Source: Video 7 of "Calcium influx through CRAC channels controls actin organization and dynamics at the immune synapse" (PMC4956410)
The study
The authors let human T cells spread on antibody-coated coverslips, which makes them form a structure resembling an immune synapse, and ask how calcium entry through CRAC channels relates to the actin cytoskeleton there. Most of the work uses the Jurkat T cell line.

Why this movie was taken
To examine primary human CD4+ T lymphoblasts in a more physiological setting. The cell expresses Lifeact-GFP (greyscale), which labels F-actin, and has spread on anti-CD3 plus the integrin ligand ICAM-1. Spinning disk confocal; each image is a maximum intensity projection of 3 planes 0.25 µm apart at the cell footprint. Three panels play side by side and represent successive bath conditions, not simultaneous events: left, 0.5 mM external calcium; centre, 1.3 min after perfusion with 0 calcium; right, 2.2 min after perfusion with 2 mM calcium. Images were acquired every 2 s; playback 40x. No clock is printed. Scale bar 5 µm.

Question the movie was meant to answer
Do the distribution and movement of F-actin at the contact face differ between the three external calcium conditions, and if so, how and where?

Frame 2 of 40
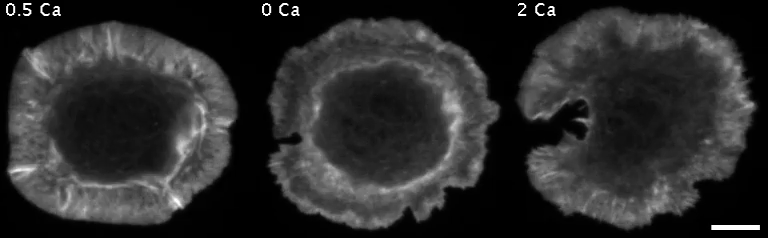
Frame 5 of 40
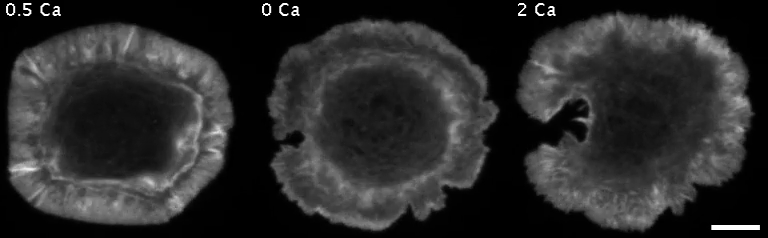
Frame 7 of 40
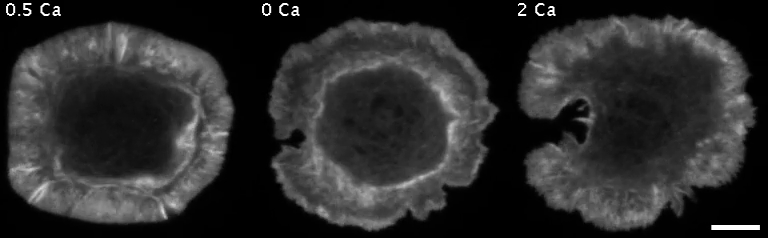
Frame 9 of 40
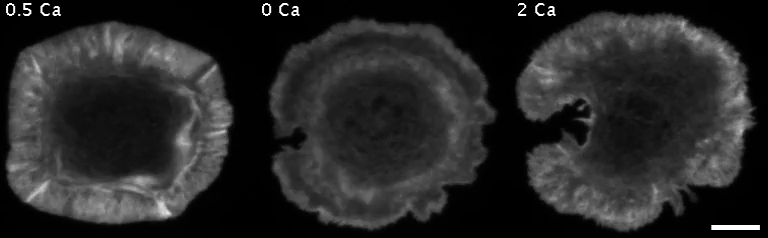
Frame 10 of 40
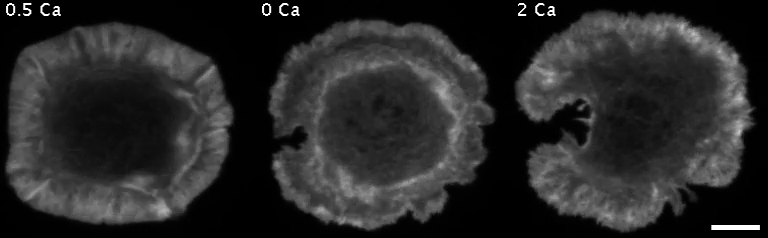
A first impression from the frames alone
The flank cable is replaced in discrete batches at roughly regular intervals. Seen: a new F-actin strand appears on the rim side of the old flank cable at about frames 2-3, 8-9 (lower flank), 16-17, 21-22, 28-31 and 35-36. At 2 s per frame this is roughly one batch every 10-16 s by eye. Between batches the strand slides inward, thickens and thins, and a dark gap often opens outside it. Inference: steady formin assembly alone would give a continuous supply of arcs. Batches suggest a relaxation cycle, in which F-actin accumulates at the border, is condensed (probably by myosin II), detaches inward, and leaves room for the next strand. Pulses of calcium or Rho activity could set the interval. The notes described renewal but not its timing. With six events, some near focus dips, the regularity may be chance.

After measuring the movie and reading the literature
Inner actin cable renewed strand by strand
In one spread human T cell, the actin cable at the inner border of the outer rim is repeatedly replaced by a new strand that appears outside the old one and slides inward, on average every 13 seconds, but this 80-second recording cannot show whether the replacement keeps a regular beat or what causes it.

What could not be tested comes first: this cell has no myosin label, drug treatment, or calcium or Rho reporter, and the timing comes from one cell over 80 s. Cause is therefore untested.

A T cell on an activating surface builds a broad actin rim with a bright cable just inside it. The first reader proposed that on the right flank, in 0.5 mM calcium, this cable is exchanged in batches at roughly regular intervals.

The exchange is real in this cell. Four of the six listed events (frames 2-3, 7-9, 16-17, 35-36) are visible and clear of focus changes; two (21-22, 28-31) are not clear of them. Kymographs show separate strands sloping inward, at a median 62 nm/s. The average of 39 births away from focus changes shows old strand, dark lane, new strand; random times do not. A second primary cell, Video 8, gives one clean similar event in 12 frames; the Jurkat movie shows fine arcs but no replaced cable.

Regularity is open. The mean interval is 13.4 s, CV 0.47. The reader's six times look even, but the probability under spaced random births runs from 0.014 to 0.12 with the assumed dead time. In simulations the observed per-line CV of 0.38 is common for random births (42% of runs) and loosely regular ones (24%), rare for near-regular ones (5%). Against my reading, random simulations yield only 3.0-3.4 births per line, while the movie gives 5.1, nearer to regular (5.4) or loosely regular (4.6) births. The detector also misplaced closely spaced test births. Autocorrelation is weak, and its largest repeat, nine frames, matches the focus changes. A loose rhythm is not excluded.

Flank and bottom are not in step (r = -0.16), which speaks against cell-wide pulses. No precursor was found in the rim beyond one frame, but that test assumed my flow of 2 px/frame, well below the 426 nm/s printed for one line of this cell. Calcium dependence is unclear: the 0 Ca ring looks fixed by eye, but strands are also missing from most of the 2 Ca panel.

The best reading is the known arc layer at the border, with myosin and formin roles inferred. The nearest opened paper shows slower border arcs in B cells; the closest T-cell paper was unavailable. The source paper mentions arcs and measures flow and rim width, not strand births in the passages and Figure 3 that I read. Longer recording at stable focus with a myosin label would decide.

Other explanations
Rivals 1 and 2 concern timing and can hold together with the arc identity.
1. Local relaxation cycle of about 10-16 s (reader): about 15%. For: birth count per line (5.1) is nearer to regular (5.4) or loosely regular (4.6) than random simulations (3.0-3.4); pooled peaks CV 0.21; six listed times P = 0.014-0.12. Against: per-line CV 0.38 fits random or loose spacing and is reached in only 5% of near-regular runs; weak autocorrelation. Accumulation, detachment and their cause are untested.
2. Whole-cell calcium or Rho pulses set the interval: about 3%. Against: flank and bottom births do not coincide, r = -0.16, circular p = 0.78. A local pulse is untested.
3. Focus changes make apparent births: about 5% as the whole explanation. They may account for 2 of 6 listed events and the birth near 11, not the other 4.
4. Rim waves or ruffles arriving at the border: about 8%. A precursor appears only 1 frame before birth (5.9 against null 0.5 ± 2.2), not 2-5 frames before. That test followed a path at 2 px/frame and would miss flow as fast as the printed 426 nm/s, so it is weak.
Clustering of births within the flank (0 of 2,000 shuffles) mainly shows that one strand spans many lines.

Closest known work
Nearest opened: PMC9142150 (keyword passages), B-cell synapse on ICAM-1. Same: arcs arise at the border and move inward more slowly (1.07 against 2.89 µm/min). Differs: B cells; filament origin traced to mDia1 at the edge; no arc-birth intervals in passages seen. What is left as new: one T cell in which single strands replace each other about every 13 s, cause unknown.
Also opened by keyword: PMC5560663 (actomyosin arcs in mouse T cells, no birth timing in passages seen); PMC6599028 (pulsatile myosin forces in B cells on soft gels, about 170 s); PMC5778112 (ICAM-1 slows flow in primary CD4+ cells); PMC12936205 (actin waves and outward cluster movement).
Not available, so not checked: PMC5100289 (Murugesan 2016, T-cell formin arcs) and PMC3245378 (arcs in migrating cells, from memory). The first may already describe arc-by-arc formation.

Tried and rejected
Injection control in a quiet sector: no strands gave no false births after frame 1; regular births were recovered within about 2 frames; closely spaced random births failed (4, 6, 15, 17, 20, 34 returned as 1, 13-14, 27-28). The detector therefore cannot resolve close births and can misplace them, so interval statistics are weak. Simulations replaced it, with strand shape and noise chosen by me.
Missing frames at dips: not supported. Cell-wide synchrony: not found. Edge retraction at birth: not seen; mean edge moves outward about 1.7 px over 14 frames, with non-independent lines.

